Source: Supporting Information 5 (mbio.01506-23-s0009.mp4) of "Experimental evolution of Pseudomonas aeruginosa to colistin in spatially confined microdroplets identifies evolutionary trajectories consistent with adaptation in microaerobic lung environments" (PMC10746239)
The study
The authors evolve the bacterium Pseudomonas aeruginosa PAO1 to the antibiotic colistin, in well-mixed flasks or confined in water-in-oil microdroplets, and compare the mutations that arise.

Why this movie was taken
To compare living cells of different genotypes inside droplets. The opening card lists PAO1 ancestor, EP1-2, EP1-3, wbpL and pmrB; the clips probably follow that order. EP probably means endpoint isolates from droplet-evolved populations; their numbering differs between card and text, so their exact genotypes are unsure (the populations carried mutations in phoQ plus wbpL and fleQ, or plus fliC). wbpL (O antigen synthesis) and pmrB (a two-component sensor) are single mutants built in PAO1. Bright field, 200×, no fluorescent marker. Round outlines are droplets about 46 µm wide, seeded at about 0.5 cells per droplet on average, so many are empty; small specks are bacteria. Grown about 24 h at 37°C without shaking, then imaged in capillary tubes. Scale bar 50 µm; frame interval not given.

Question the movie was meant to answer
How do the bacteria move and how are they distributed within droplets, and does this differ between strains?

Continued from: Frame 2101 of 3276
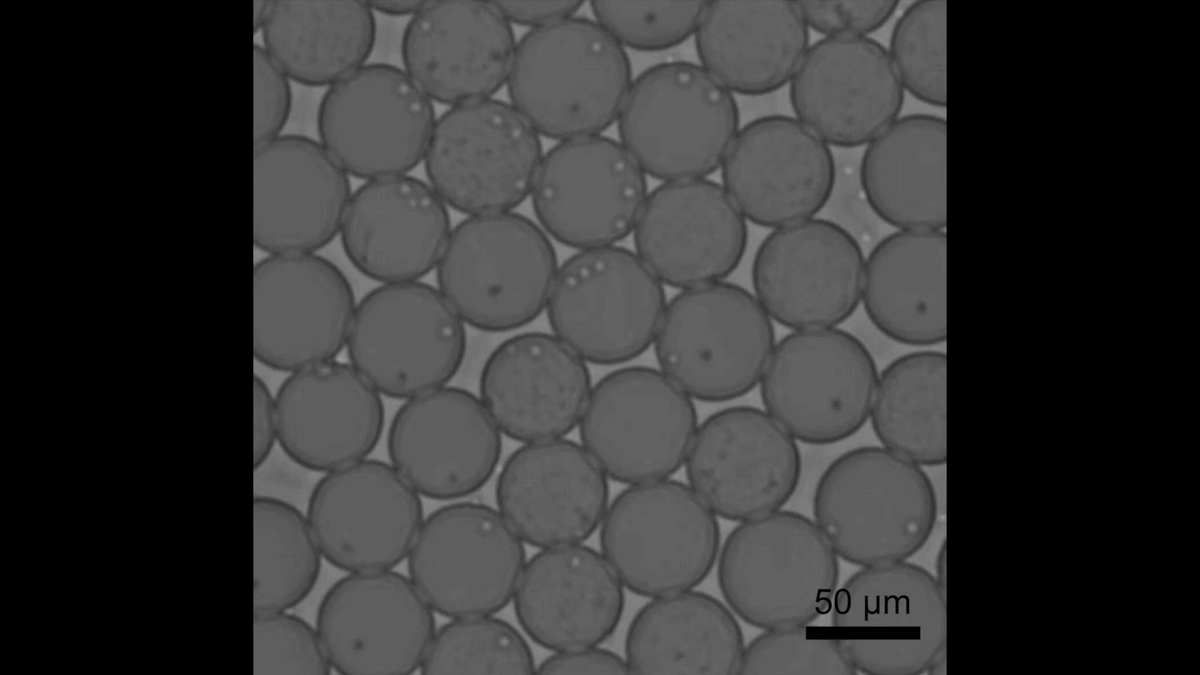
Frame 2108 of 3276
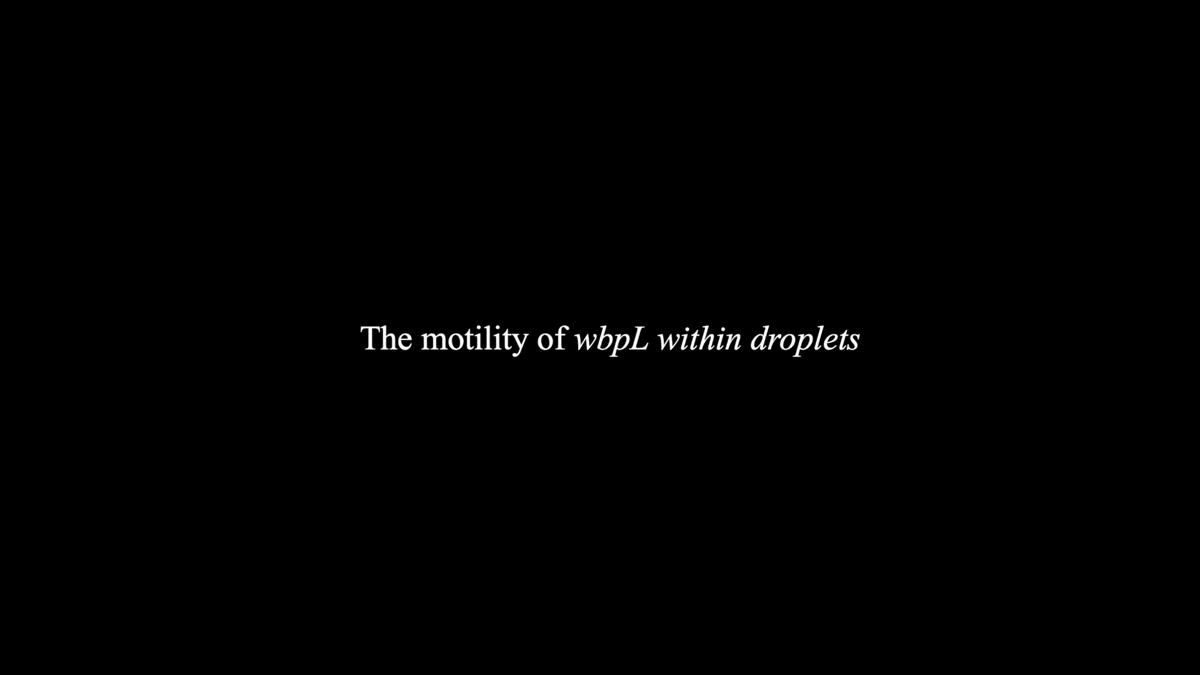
The wbpL mutant is announced next, but none of its cells are in view yet, so this interval says nothing about how they move or spread.

In other work, WbpL is the sugar transferase that starts both O antigen chains of PAO1, so losing it leaves lipopolysaccharide with a bare core. This strain was built in PAO1, so it should keep the ancestor's flagellar genes, making it a test of the cell surface alone. If its cells form compact clumps like those of EP1-2, O antigen loss would be enough to make cells adhere. If they stay dispersed and rearrange, EP1-2 clumping probably needs something more, such as a fleQ mutation that raises matrix production or removes flagella. Clumping could also hide working flagella, so still cells would not by themselves mean the swimming machinery is lost.

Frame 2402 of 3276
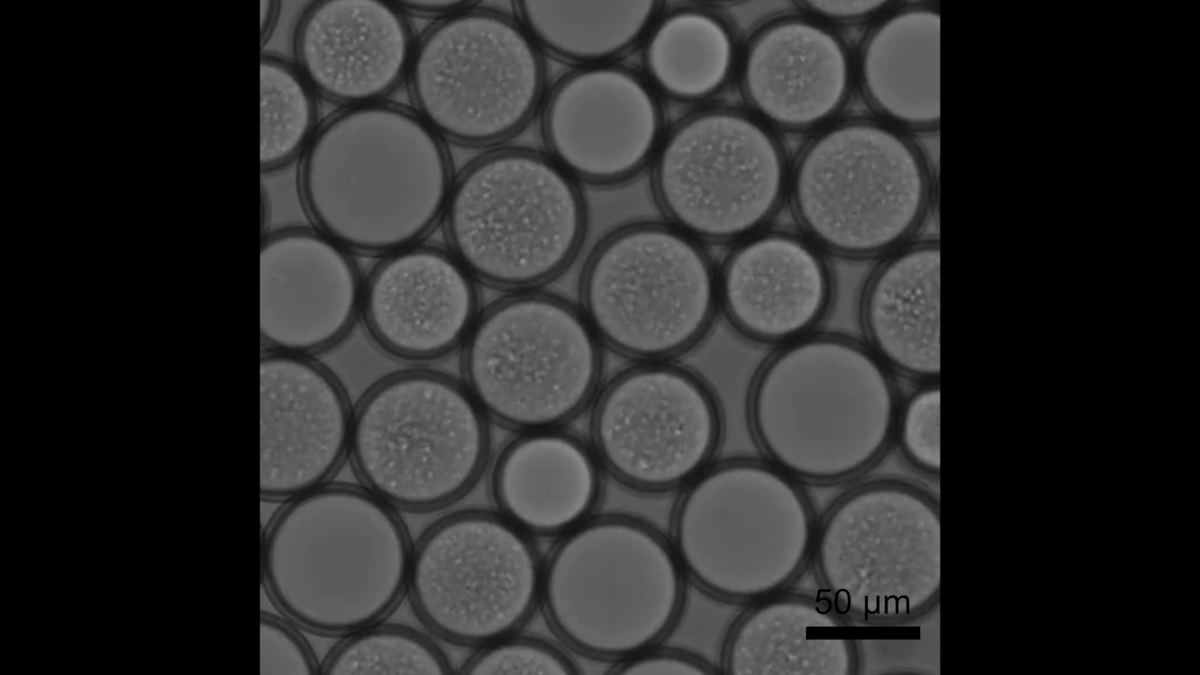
The wbpL mutant has grown as dispersed populations: specks spread across most of each occupied droplet, with no compact masses like those of EP1-2 and no dense rim. If this strain lacks O antigen as designed, exposing the lipopolysaccharide core is not enough here to bind cells into large clumps. That weakens my earlier suggestion that a stickier surface alone explains EP1-2; its clumping probably needs another change, perhaps fleQ loss with more matrix or no flagella. Weak adhesion remains possible, since the specks are coarse and one droplet at the right edge holds darker ones that could be small aggregates or cells at another depth.

Well over half the droplets are occupied, more than the 39% expected, so seeding was probably denser. Grainy droplets are not clearly smaller overall, so this sample does not strengthen the osmotic shrinkage idea. One frame of this strain cannot separate swimming from jiggling.

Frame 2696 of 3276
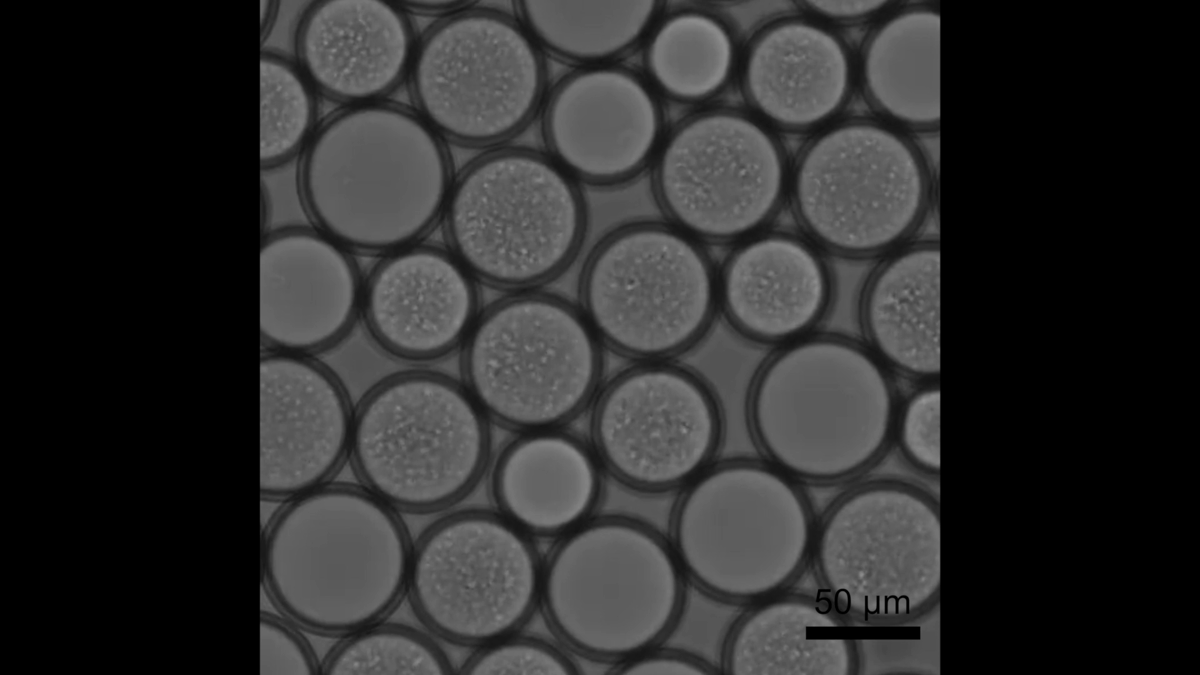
The wbpL cells stay suspended and keep rearranging for the rest of this clip, without forming compact EP1-2-like clumps or gathering at the oil interface. Their movement is slow and diffusive. Individual specks can be followed while droplet outlines barely move, shifting about 0.2 µm in six frames and 0.65 µm in 48, with squared displacement growing in proportion to time. This supports the earlier reading that losing O antigen alone does not lock cells together here. A swimmer would run nearly straight over such short distances, so the tracked cells are jiggling rather than swimming, whatever the frame interval, though a few fast cells could be missed.

Mixing is incomplete: one droplet left of centre keeps a coarser patch on one side through most of the interval, and the droplet at the right edge keeps its darker specks. Diffusion this slow would not even out such patches within the clip, although settling or weak association could also maintain them. The strain should retain ancestral flagellar genes, so its flagella are probably idle rather than absent.

Clear droplets remain clear beside crowded ones, so no visible exchange of cells occurs between compartments.

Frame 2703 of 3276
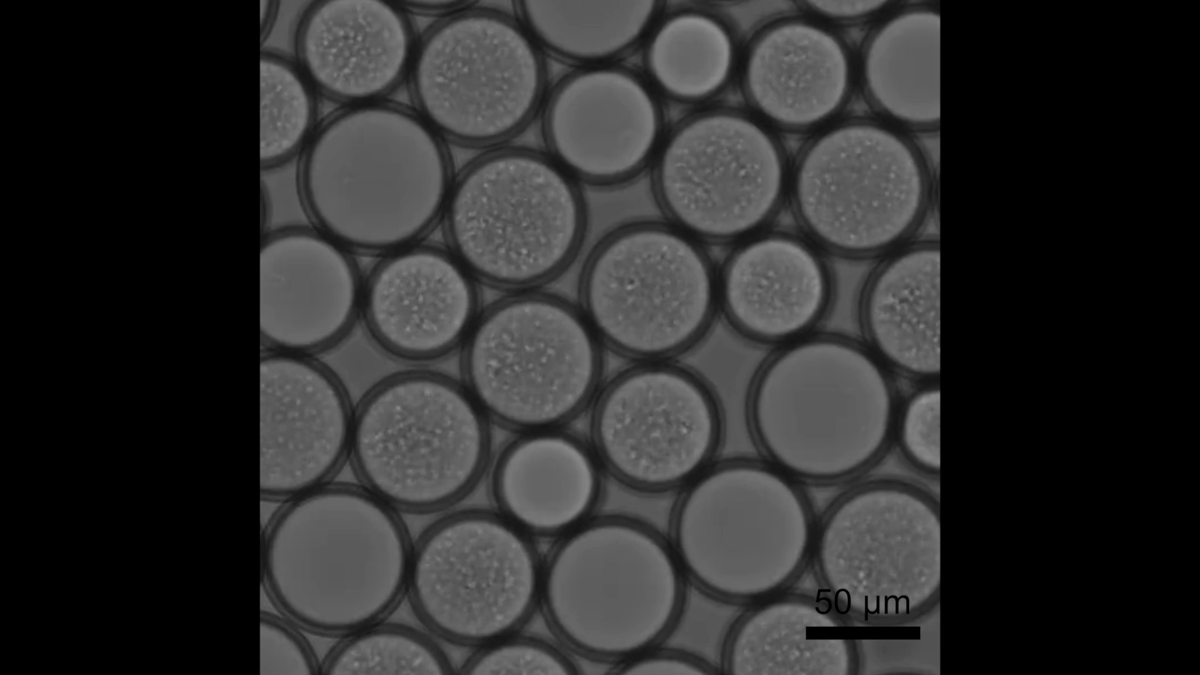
The wbpL cells mostly hold their arrangement over these seven frames: the coarse patch on one side of the droplet left of centre persists, a compact spot in the central droplet stays put, and nearly all specks keep their neighbours with shifts of only about 0.2 µm. The ancestor's grain changed almost completely over the same number of frames.

If the clip runs near video rate, a vigorous swimmer should cover several micrometres here and Brownian motion roughly half a micrometre, so slow jiggling, perhaps hindered near the droplet's bottom, fits these cells better than swimming. Starvation or low oxygen may have idled the motors, or cells may have settled. Losing O antigen is a less obvious cause: in other work, PA14 mutants lacking O-specific antigen kept intact flagella and normal swimming speed in liquid, although their spread on soft agar fell [PMC13753792]. The comparison stays provisional because the frame interval is unknown and could differ between clips, and the ancestor's crowding could exaggerate its change.

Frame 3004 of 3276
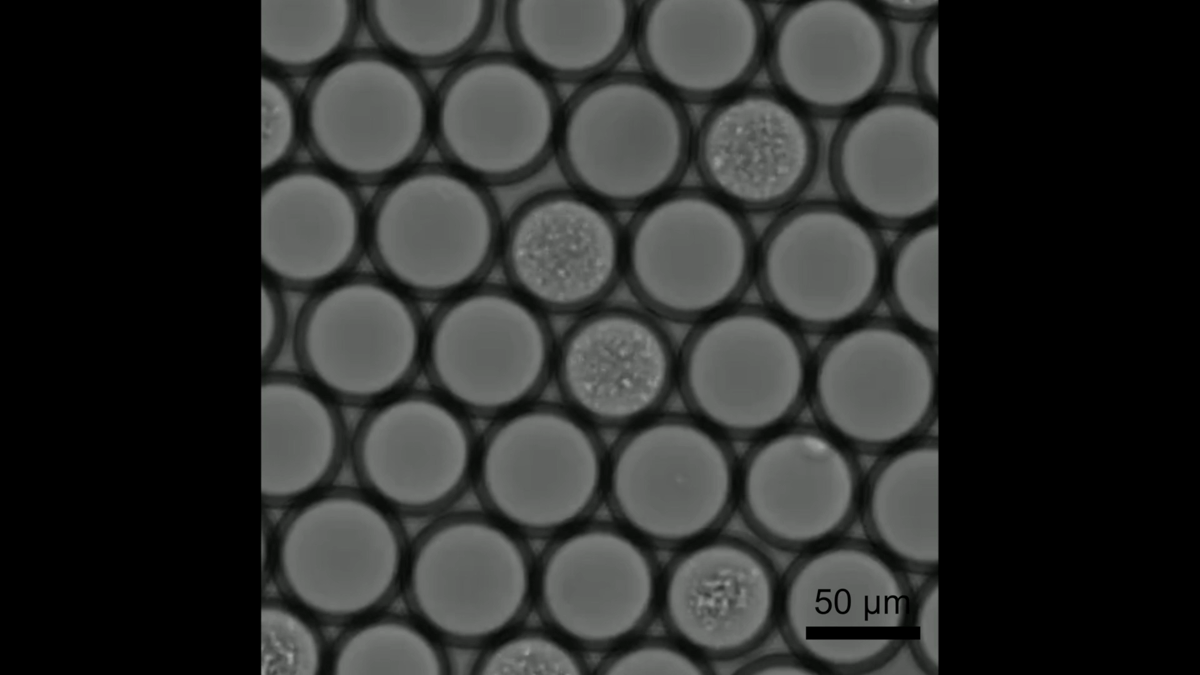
The pmrB mutant has grown in only a few droplets, mostly as dispersed populations, but its cells are not arranged alike in all of them. Three populations through the middle of the field spread specks across their width, whereas one near the scale bar has a coarse, loose central patch and another at the lower left edge has similarly coarse texture. These are less compact than EP1-2 clumps and could be weakly associated cells, cells settled at the droplet's bottom, or a different focal depth. In other work, pmrB resistance mutations add positively charged aminoarabinose to lipid A; reduced surface charge might weaken repulsion between cells, but flagellar genes should be intact.

Roughly a sixth of the droplets are occupied, below the expected 39%, probably from sparser seeding or fewer viable founders. Grainy droplets are about a fifth smaller in volume, as in EP1-3, supporting osmotic shrinkage with growth. One frame of this strain leaves swimming untested.

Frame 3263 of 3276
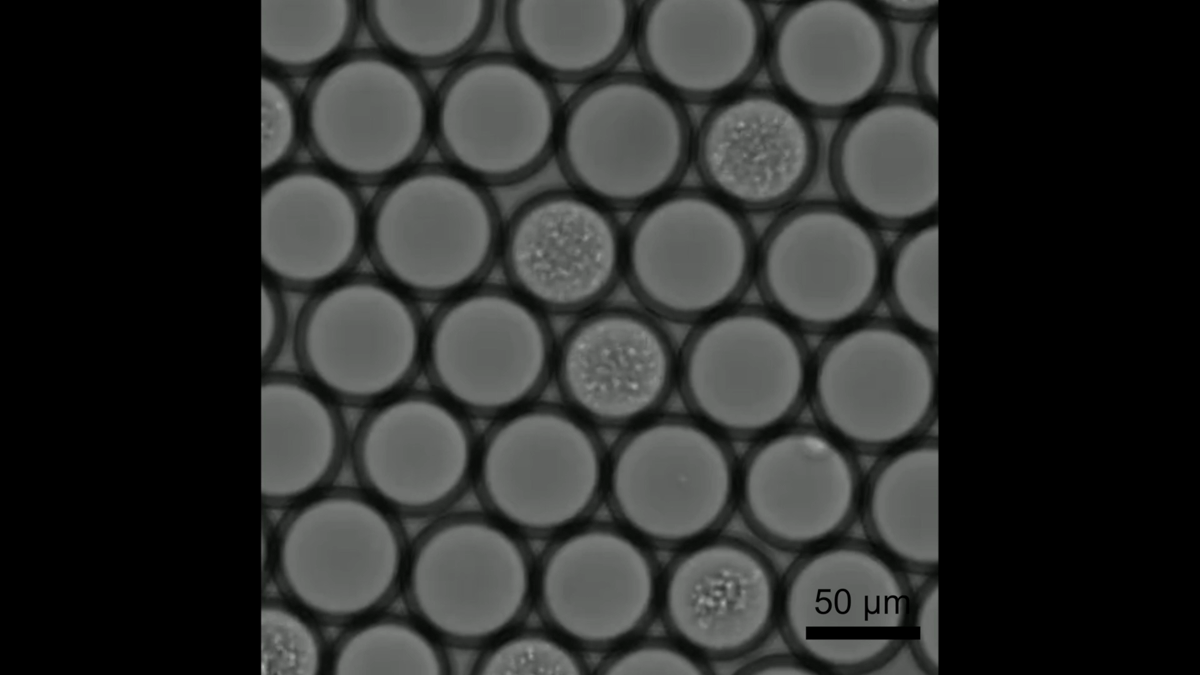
The pmrB cells stay suspended and rearrange gradually in the evenly filled droplets, while in the droplet near the scale bar they stay gathered toward the centre. That patch keeps its place and much of its internal pattern to the end, its specks shifting only about half a micrometre in 48 frames. Its cells are therefore slower than their neighbours, probably settled at the droplet's lowest point or weakly stuck together, though the patch is less compact than EP1-2 clumps.

In the middle populations, specks move about 0.3 µm in six frames and 0.95 µm in 48, with squared displacement growing nearly in proportion to time. That is how diffusing cells behave; swimmers would run nearly straight over such short distances, and the pattern here survives many times longer than the ancestor's. Most of these cells are therefore probably not swimming, despite presumably intact flagellar genes. Low oxygen or starvation may have idled their motors, and a few fast cells could be missed.

Across the movie, only EP1-2 lives mainly in compact, lasting clumps. Neither wbpL loss nor the pmrB mutation reproduces that here, so its clumping probably depends on another mutation or a combination. Only the ancestor reshuffles quickly enough to suggest swimming, though absolute speeds remain unmeasured.

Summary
Each droplet is a closed culture in which *P. aeruginosa* descends from one or a few founders. Surface adhesion, flagellar activity, diffusion and settling then determine where its cells lie. Strains occupy successive clips, each named by a card, so differences between them are not changes over time. Ancestor cells lived dispersed, and the grain of several populations was mostly replaced within six or seven frames, throughout the clip (603–904). EP1-2 cells lived mainly in compact clumps that moved 2 µm at most within their droplets, with slow specks around them (1205–1499). EP1-3 cells were mostly dispersed and wandered gradually without lasting clumps (1807–2101). The wbpL cells were also dispersed and jiggled slowly, nearly all keeping their neighbours over seven frames (2402–2703). The pmrB cells were mostly dispersed and diffused, with one central patch that kept much of its pattern (3004–3263). Clear droplets stayed clear beside crowded ones, so no exchange of cells was visible. The growth that produced these populations happened before imaging.

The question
The movie answers the question in large part. Distribution differs clearly in the fields shown: EP1-2 clumps (1205, 1499), while the ancestor (897), EP1-3 (1807), wbpL (2402) and pmrB (3004) are mostly dispersed. Since neither single mutant reproduces the clumps, EP1-2 probably needs another mutation or a combination.

Movement falls into two classes. Ancestor grain turns over within about six frames (897–904), consistent with swimming. In EP1-3, wbpL and pmrB the arrangement fades over about a hundred frames or more, and specks that can be followed spread as diffusing particles do: about 0.2 to 0.3 µm in six frames for wbpL and pmrB, and 0.65 to 1 µm in 48 for all three. EP1-2's loose specks are slow too. So most cells of the four derived strains appear not to be swimming. The unknown and possibly unequal frame interval, the ancestor's crowding and one field per strain prevent absolute speeds, and rare fast cells could be missed.

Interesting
1. Occupied droplets are about a fifth smaller in volume than clear ones in EP1-3 and pmrB (1807, 3004). Growth may consume solutes, drawing water out by osmosis. I am moderately sure of the size difference but less of its cause, because ancestor droplets showed the opposite and wbpL no clear difference. Track droplet diameter from seeding, with killed-cell and osmolyte controls.

2. The wbpL and pmrB cells, presumably flagellated, move like diffusing particles (2402–2703, 3004–3263). I am fairly sure of the slow movement and unsure of the cause. O antigen loss alone is a weak explanation, because PA14 mutants lacking O-specific antigen swim at normal speed in liquid [PMC13753792]; low oxygen, starvation or a later growth stage could idle the motors. Track cells at a known frame rate, beside the ancestor at matched density and a fliC-deleted strain, with and without oxygen resupply.

3. The wbpL mutant stays dispersed here (2402–2703), yet a PAO1 wbpL deletion formed large clumps in synthetic sputum containing mucin and DNA [PMC8406328]. Clumping after O antigen loss may therefore depend on medium, and EP1-2 may add its own matrix or lose flagella. Confidence is moderate. Repeat the droplets with and without polymers, comparing wbpL alone with wbpL plus fleQ.

4. Populations of one strain differ in texture: fine or coarse in EP1-3, evenly spread or centrally gathered in pmrB (1807, 3263). Founder state, growth stage or new mutations may set each droplet's behaviour, but settling or focal depth could contribute. Confidence is low to moderate. Take z-stacks, then recover and sequence single droplets.

